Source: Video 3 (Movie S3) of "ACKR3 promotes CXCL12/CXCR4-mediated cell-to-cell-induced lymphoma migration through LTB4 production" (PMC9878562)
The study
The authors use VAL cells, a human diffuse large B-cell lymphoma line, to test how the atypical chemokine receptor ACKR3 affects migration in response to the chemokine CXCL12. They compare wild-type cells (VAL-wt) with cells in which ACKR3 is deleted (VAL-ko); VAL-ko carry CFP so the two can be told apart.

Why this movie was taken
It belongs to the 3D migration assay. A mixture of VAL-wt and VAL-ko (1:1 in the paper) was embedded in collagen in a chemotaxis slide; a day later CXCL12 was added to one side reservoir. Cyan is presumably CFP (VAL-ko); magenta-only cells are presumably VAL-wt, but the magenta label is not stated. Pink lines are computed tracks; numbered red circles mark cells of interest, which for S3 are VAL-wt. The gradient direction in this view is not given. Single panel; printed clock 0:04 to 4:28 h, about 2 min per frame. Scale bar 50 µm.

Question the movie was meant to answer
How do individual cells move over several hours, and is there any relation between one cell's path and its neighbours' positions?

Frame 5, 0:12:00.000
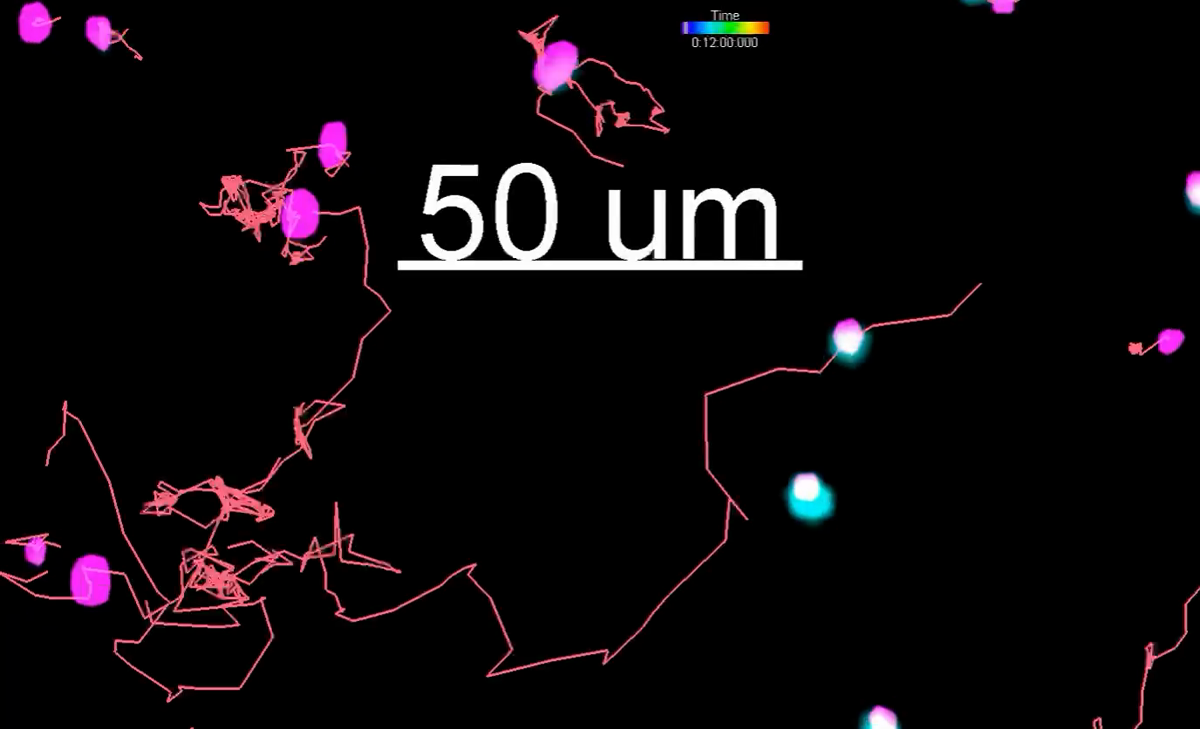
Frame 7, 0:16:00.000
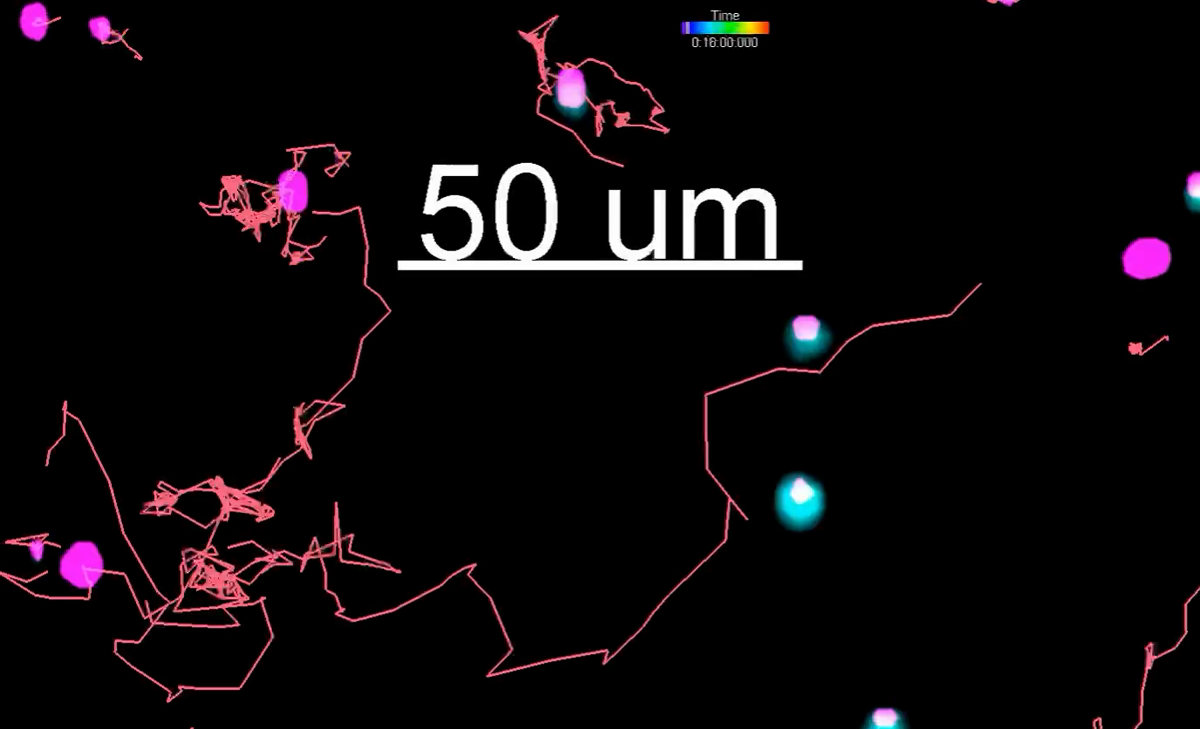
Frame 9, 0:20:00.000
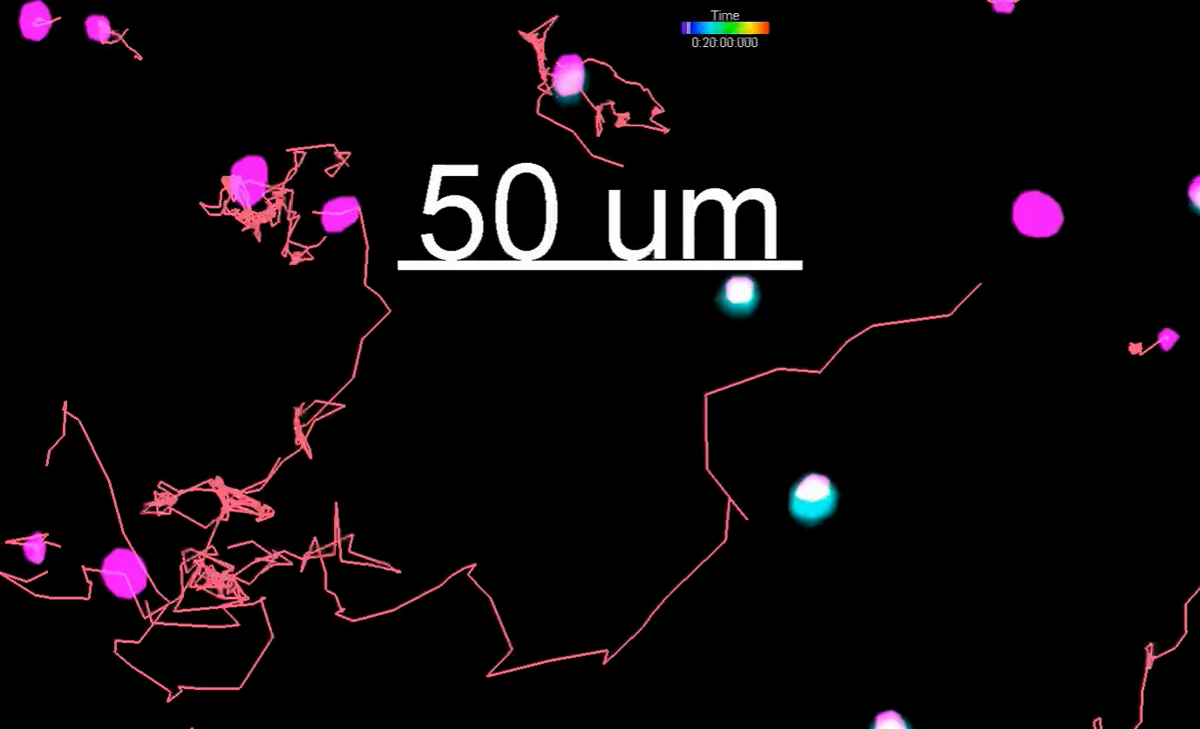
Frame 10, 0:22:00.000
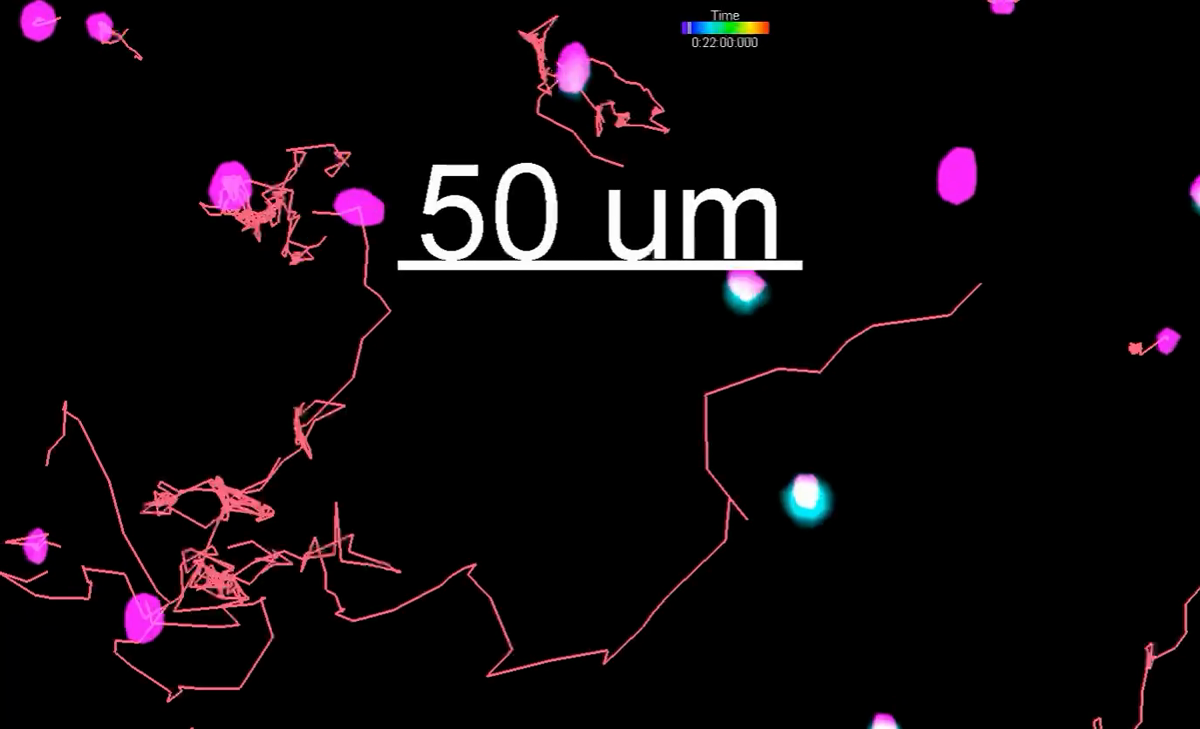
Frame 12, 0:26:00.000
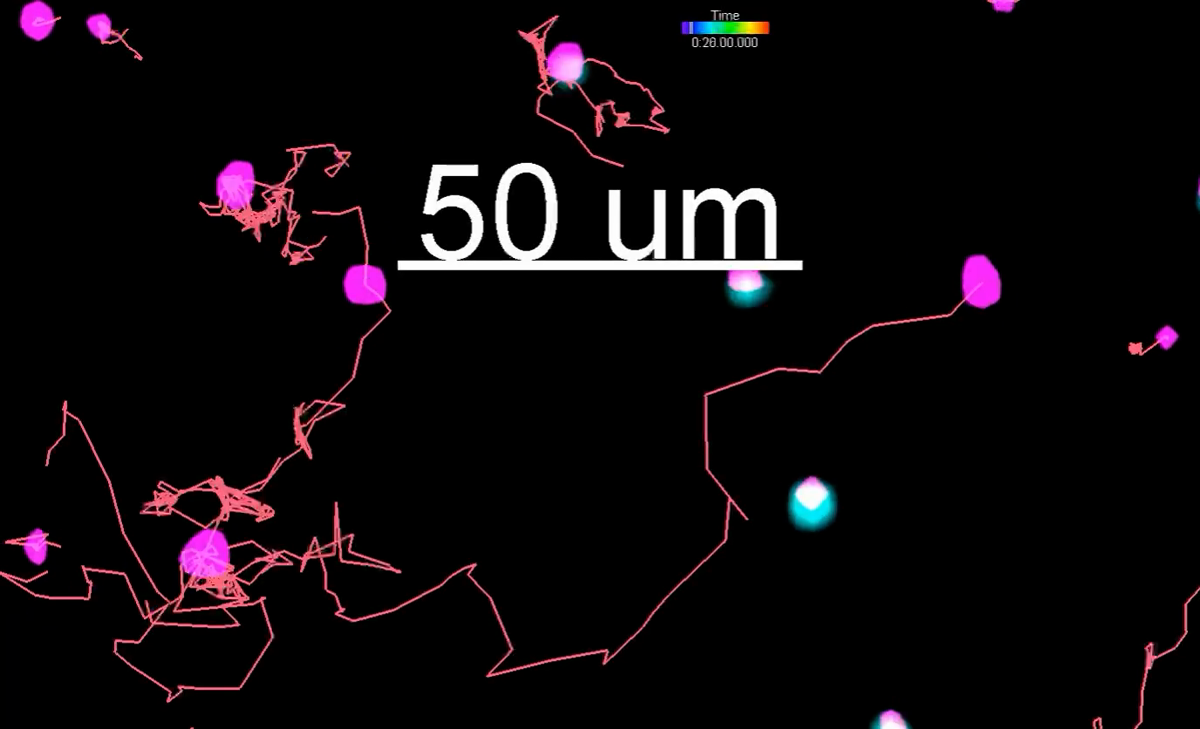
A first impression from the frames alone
A presumed VAL-ko cell and cell 3 appear to use each other's former places. Seen: cell 3 passes at about 0:32 through almost the same projected point the upper CFP-positive cell occupied at 0:10-0:12. By 1:58 that CFP-positive cell has moved about 4 µm from the sharp bend where cell 3 turned at about 0:38. In nearly every later sampled frame it stays within about 5 µm of that bend, over two hours after cell 3 left. The notes treat re-occupation as one example involving presumed VAL-wt cells only; this may be a second, reciprocal example that includes a cell without ACKR3. Inference: both may use the same passable opening, collagen may be remodelled by the first user, or a soluble or membrane trace may remain. If the genotype call is right, the responding cell would not need ACKR3. The cell started only about 10-15 µm from the bend and depth is unknown, so chance is a serious alternative.

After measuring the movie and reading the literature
Two lymphoma cells share spots, possibly by chance
In one pair of cells in a projected movie, a fast lymphoma cell crosses a neighbour's earlier position, and about 80 minutes after the fast cell made a sharp turn the slow neighbour drifts to that turn and stays; the overlap is real on screen, but chance remains the best explanation.

Three tests that would settle this cannot be run on these files: depth match, collagen structure, and a control field. What follows is one pair of cells in one movie.

A slow CFP-positive cell, presumed to lack ACKR3, and a fast presumed wild-type cell (cell 3) share places on screen. At 0:10-0:12 the CFP-positive cell sat where cell 3 passed at 0:32, 0.3 µm apart. Cell 3 turned sharply at 0:38, when the CFP-positive cell was 14 µm from the turn. The slow cell came within 5 µm at 1:58 and was within 5.4 µm in 76 of 76 detected frames to the end. The first reader's numbers hold.

Two details do not fit a response to a paused former occupant. Cell 3 shows no pause at the turn, only 9 µm steps. The slow cell did not come to rest: it wandered 2.6 µm there against 1.0 µm at an earlier place off the path.

Turning the slow cell's own track around its 0:38 position makes it camp at this bend in 4% of orientations, but at some vertex of cell 3's path in 15%. The pair's re-visit count is 48 frames against 8 expected, p=0.075, uncorrected for having picked the pair; the same test easily catches a synthetic follower. Several other measures also lean towards sharing, at 3.7-6.5%, so chance is favoured, not proven. Across cells, wild-type spots later used by knockout cells reach p=0.055, but 48 of 58 frames are this pair. Knockout spots later used by wild-type cells are not above chance in 3 of 3 movies. The new, reciprocal half therefore rests on one crossing.

The track line seems to disappear behind the slow cell, but at matched brightness it shows as through cell 3: colour blending, not depth (few pixels).

The paper already says VAL-ko often move to a spot a VAL-wt has left, and that cells arrest at a former leader's spot regardless of ACKR3. By eye its own examples look so in 2 of 2 other movies, yet neither shows a significant excess for knockout cells. The legend for this movie names only wild-type cells, and Figures 4 and S3 hold no re-occupation analysis. Footprint-guided movement is known on patterned surfaces.

Best reading: neighbours with overlapping ranges in a projection, about 60%. A shared gap in the collagen is the main rival, about 20%; attraction by a wild-type signal about 12%. Cause and genotype are untested.

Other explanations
(1) Shared physical opening, or collagen loosened during the day before imaging: about 20%. For: needs no signal, and fits a cell passing in each order. Against: no collagen signal; Methods describe thin homogeneous fibres; overlap does not exceed a fair null. Untested: collagen imaging.
(2) Authors' mechanism, KO cell drawn to where a wt had been, via LTB4 or CXCL12 microgradients: about 12%. For: paper's text, p=0.055 here. Against: no resolved pause, 80 min delay, no significant excess in Video_1 (13 vs 4.4, p=0.107, though above expectation) or Video_2 (21 vs 25.8, p=0.667); cannot explain event 1, where the KO came first. Untested: inhibitors or gradients in this assay.
(3) A trace left by the first cell, including KO to wt: about 3%. Against: ko-to-wt not above chance in 3 of 3 movies, although a wt is seen on a former KO path in Video_1.
(4) Direct interaction at 0:36, cells 8.7 µm apart: about 5%; the CFP+ cell was still near its old place at 1:18 and moved towards the bend after that.
(5) Different depths: cannot be excluded; this is one form of the chance reading. Field drift is unlikely: near-static cell tracks 1 and 9 end within about 3 µm of their starts.

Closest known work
Nearest: PMC9878562 (source, opened): same cells and movies; states wt-to-ko re-occupation and arrest at former leader spots regardless of ACKR3. Left as new: only the reciprocal order (wt crossing a former KO place, one event, not above chance) and a chance test.
PMC8257581 (opened): cells leave long-lived footprints that steer later movement, including a second batch of cells on conditioned substrate; differs in being 1D/2D micropatterns (MDCK in the passages read), not lymphoma cells in collagen.
PMC10431708 (not opened, search opening only): fibroblast-deposited tubular tracks guide cancer cells.
PMC5301232 (not opened): malignant leader cells promote invasion of non-invasive followers.

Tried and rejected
Depth from track lines: the line seems to vanish behind the CFP+ cell, but at matched brightness this is blending and saturation; rejected as a depth cue.
Drift: near-static cells stay within about 3 µm start to end.
Duplicated frames removed in all three movies.
General re-occupation in this movie: wt-to-wt 115 vs 66.6, p=0.135; wt-to-ko 58 vs 18.3, p=0.055; ko-to-wt 2 vs 3.3, p=0.455; ko-to-ko 0 vs 5.5, p=1.0. One wt-to-wt pair (cell 3 and an earlier passer) reached p=0.01, uncorrected. Video_1: wt-to-wt 33 vs 2.9, p=0.04, one pair supplying 32 frames, possibly a broken track; not pursued.
Arrest at the bend: not supported, spread is larger there than before.

